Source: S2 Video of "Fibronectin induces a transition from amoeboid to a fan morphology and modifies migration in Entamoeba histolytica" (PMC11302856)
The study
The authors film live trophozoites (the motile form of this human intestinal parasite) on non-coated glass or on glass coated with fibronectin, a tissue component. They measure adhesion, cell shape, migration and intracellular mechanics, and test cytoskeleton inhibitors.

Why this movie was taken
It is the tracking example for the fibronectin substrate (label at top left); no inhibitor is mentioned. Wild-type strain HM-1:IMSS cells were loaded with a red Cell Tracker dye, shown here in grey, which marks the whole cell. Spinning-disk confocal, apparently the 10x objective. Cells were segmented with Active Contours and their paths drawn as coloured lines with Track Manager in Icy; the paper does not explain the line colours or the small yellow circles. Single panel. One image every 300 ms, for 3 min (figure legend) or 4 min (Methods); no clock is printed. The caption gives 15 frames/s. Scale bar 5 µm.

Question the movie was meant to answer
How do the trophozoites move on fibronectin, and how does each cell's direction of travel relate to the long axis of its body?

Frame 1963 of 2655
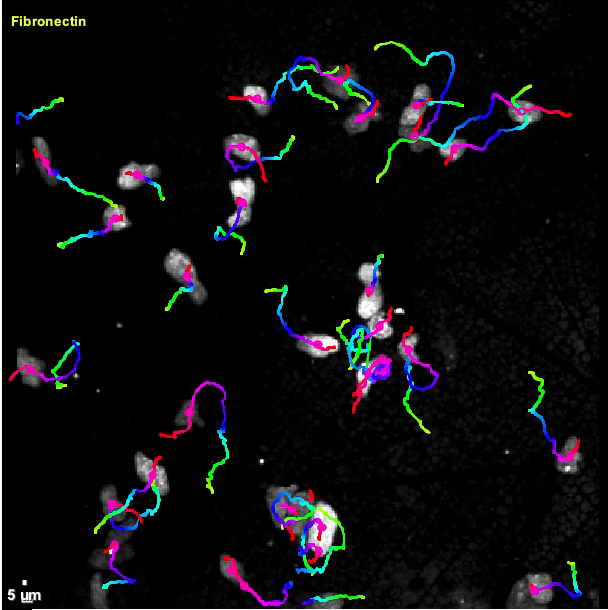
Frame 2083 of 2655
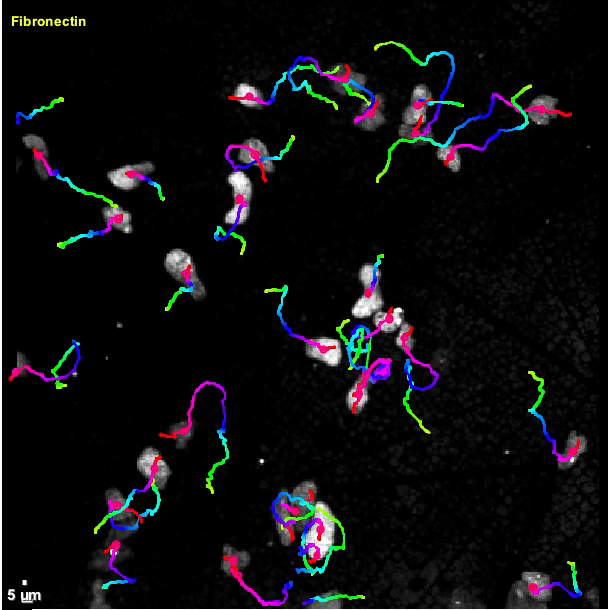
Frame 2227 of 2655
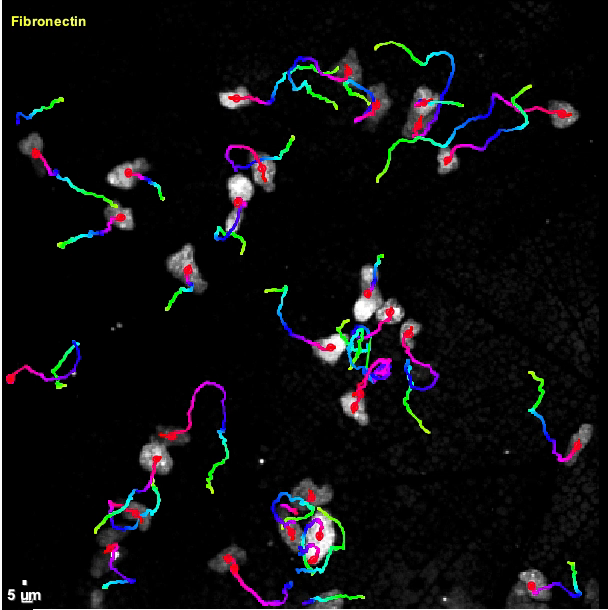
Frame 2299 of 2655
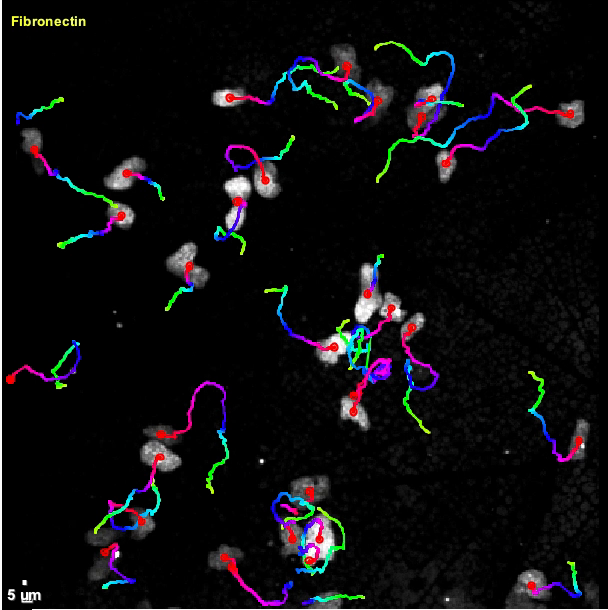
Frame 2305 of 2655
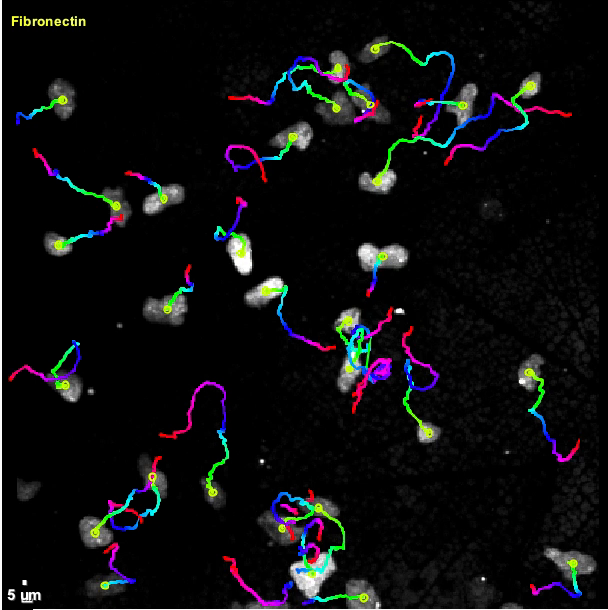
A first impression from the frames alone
Reversible shift of dye signal between two lobes with the cell centre nearly still. The cell changes from a rod to two lobes. The lower lobe's share of the dye then falls from about 40% to about a quarter and returns to about 41% (2083-2299) while the waist tightens and reopens. The thin lower part therefore refilled, which a simple retracting tail would not do. In other systems, two contractile poles joined by a neck can be unstable and exchange volume in alternation. A similar competition could explain how shape change is uncoupled from travel here. Flow and contraction are inferred; only whole-cell dye is visible.

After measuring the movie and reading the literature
Amoeba's dye shifts between its two ends
In one amoeba on fibronectin, the fluorescent dye shifted between the two ends and back while the cell hardly travelled; one such swing came before its narrow waist formed, so the waist is probably not needed, and whether fluid really flows was not seen.

What cannot be tested comes first: this movie shows one plane of whole-cell dye, so lobe volume, flow through the neck and contraction are all unseen. What follows rests on one cell.

In that cell, a dumbbell late in the movie, the dye does shift between lobes and back. The lower lobe's share goes 0.49, 0.32, 0.43, 0.30, 0.43 between frames 1911 and 2301, whichever threshold or dividing line is used, while the centroid moves only a few pixels. The first reader saw the second of two dips.

Does this mean that contents move? The lobes brighten and dim in opposition (r = -0.84), which argues for it. But on three of four legs the upper lobe offsets only 20-43% of the lower lobe's change, and total signal changes by 9-14%, more than is typical of other cells. Saturation of the upper lobe hides some of the balance, and tilt or thickening could supply some of the rest. Exchange is therefore likely, not shown.

Is the neck the cause? Before any waist existed, dye swung once between the same two ends (lower half 0.44, 0.53, 0.41 at 1651, 1731, 1846), in all five measures and with a steady total (CV 1.6%). That is one clear swing; the bump that follows is too small to count. It weakens the idea that a neck is required, without excluding that the neck later strengthens the swings. Six other tracks with a narrowed middle show no repeated alternation (0 of 6, by eye), although one has an equally large one-way change. Swing size is exceeded by 6 of 39 other tracks, and spacing is typical of the field. About 14 s per swing follows from an inferred image rate.

The simplest reading is reversing cytoplasmic streaming between two competing ends, made visible by an unusual shape (60%). Focus or thickness change is the strongest rival (20%). Aborted division remains possible: this species abandoned 8 of 40 recorded constrictions, but no long bridge forms here and the movie ends first.

The source paper shows this cell's last image in Fig 7A without comment, and Figs 4, 5, 6, 8 and 9 do not show the exchange. The nearest opened paper, BioFlow, reports streaming and periodic protrusion at 4.6 and 7.9 s in this species. What is left is a single slower, two-lobed example. Fast z-stacks with nuclear and myosin II markers would decide.

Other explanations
(1) Height or focus change plus display clipping explains most of the late swings: 20%. For: total changes of 9-14% on 3 of 4 legs, above the 4% median of other tracks; r = 0.88 between lower lobe and total; up to 31% saturated pixels. Against: lobe area and width change as well; upper and lower brightness oppose each other; the earlier swing leaves the total steady; NA 0.3, 10x should section poorly (inference). Tilt of the cell is not excluded.

(2) Neck-coupled contractile instability (the first reader's idea): 10%. For: waist and lower lobe narrow together; opposed lobes; the two refills happen only in the dumbbell, and only 1 clear swing precedes it. Against: that swing; 0 of 6 other narrowed tracks alternates repeatedly. Half-share spans there are 0.05, 0.06, 0.08, 0.09, 0.12 and 0.15. Track 10's 0.15 equals this cell's swing, but it is mainly a one-way drift. Contraction is not imaged.

(3) Early or aborted division: 7%. For: two lobes with a tightening waist; 8 of 40 recorded constrictions in this species aborted and re-fused. Against: no long thin bridge and no pulling apart; the neighbour approaches the upper lobe, not the neck. Nuclei are unlabelled and the recording ends.

(4) Overlay, mask or two overlapping cells: 3%. The curve survives mask, threshold and line changes; a single cell is seen from frame 1.

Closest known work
Nearest, opened: PMC5569094 (BioFlow, passages). Same: E. histolytica, cytoplasmic streaming, periodic protrusion (4.6 and 7.9 s, 10 cells). Differs: no two-lobed exchange, shorter periods. Left as new: 1 slow-moving dumbbell on fibronectin with about 14 s swings.
Opened: PMC2659751 (passages): constriction, helper cells, aborted division in 8 of 40. Same: two joined halves. Differs: long bridge, no exchange reported in the passages read.
Opened: PMC5986921 (word search only): nothing relevant found.
Opened: PMC11302856, the source paper.
Not opened: PMC6478327 (abstract opening): periodic endoplasm streaming in Physarum mesoplasmodia, much larger.
From memory, not found in the open search and untested: Sedzinski 2011 (polar instability in cytokinesis), Maugis 2010 (pressure instability and blebs in E. histolytica).

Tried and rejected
- 'The neck follows a regular oscillation': narrowed. Only 1 clear swing precedes the neck in all 5 measures; the next bump is about 0.03.
- A clock: rejected. Share-peak spacing over all tracks is broad (10th-90th percentile 100-390 file frames), and this cell offers only 4 intervals.
- Unusual swing size: rejected. 6 of 39 other tracks (fragments, not unique cells) exceed it.
- Field-wide brightness change, splice: field mean 8.2-8.65; the file returns to its start near 2305 and then holds, so later frames were dropped.
- Neighbour in the mask near 1561 and 2281: cut out afterwards. Tracks 10, 21 and 30 lie in the crowded centre and are poor controls.
- Checks gave no usable result (memory error; empty output).

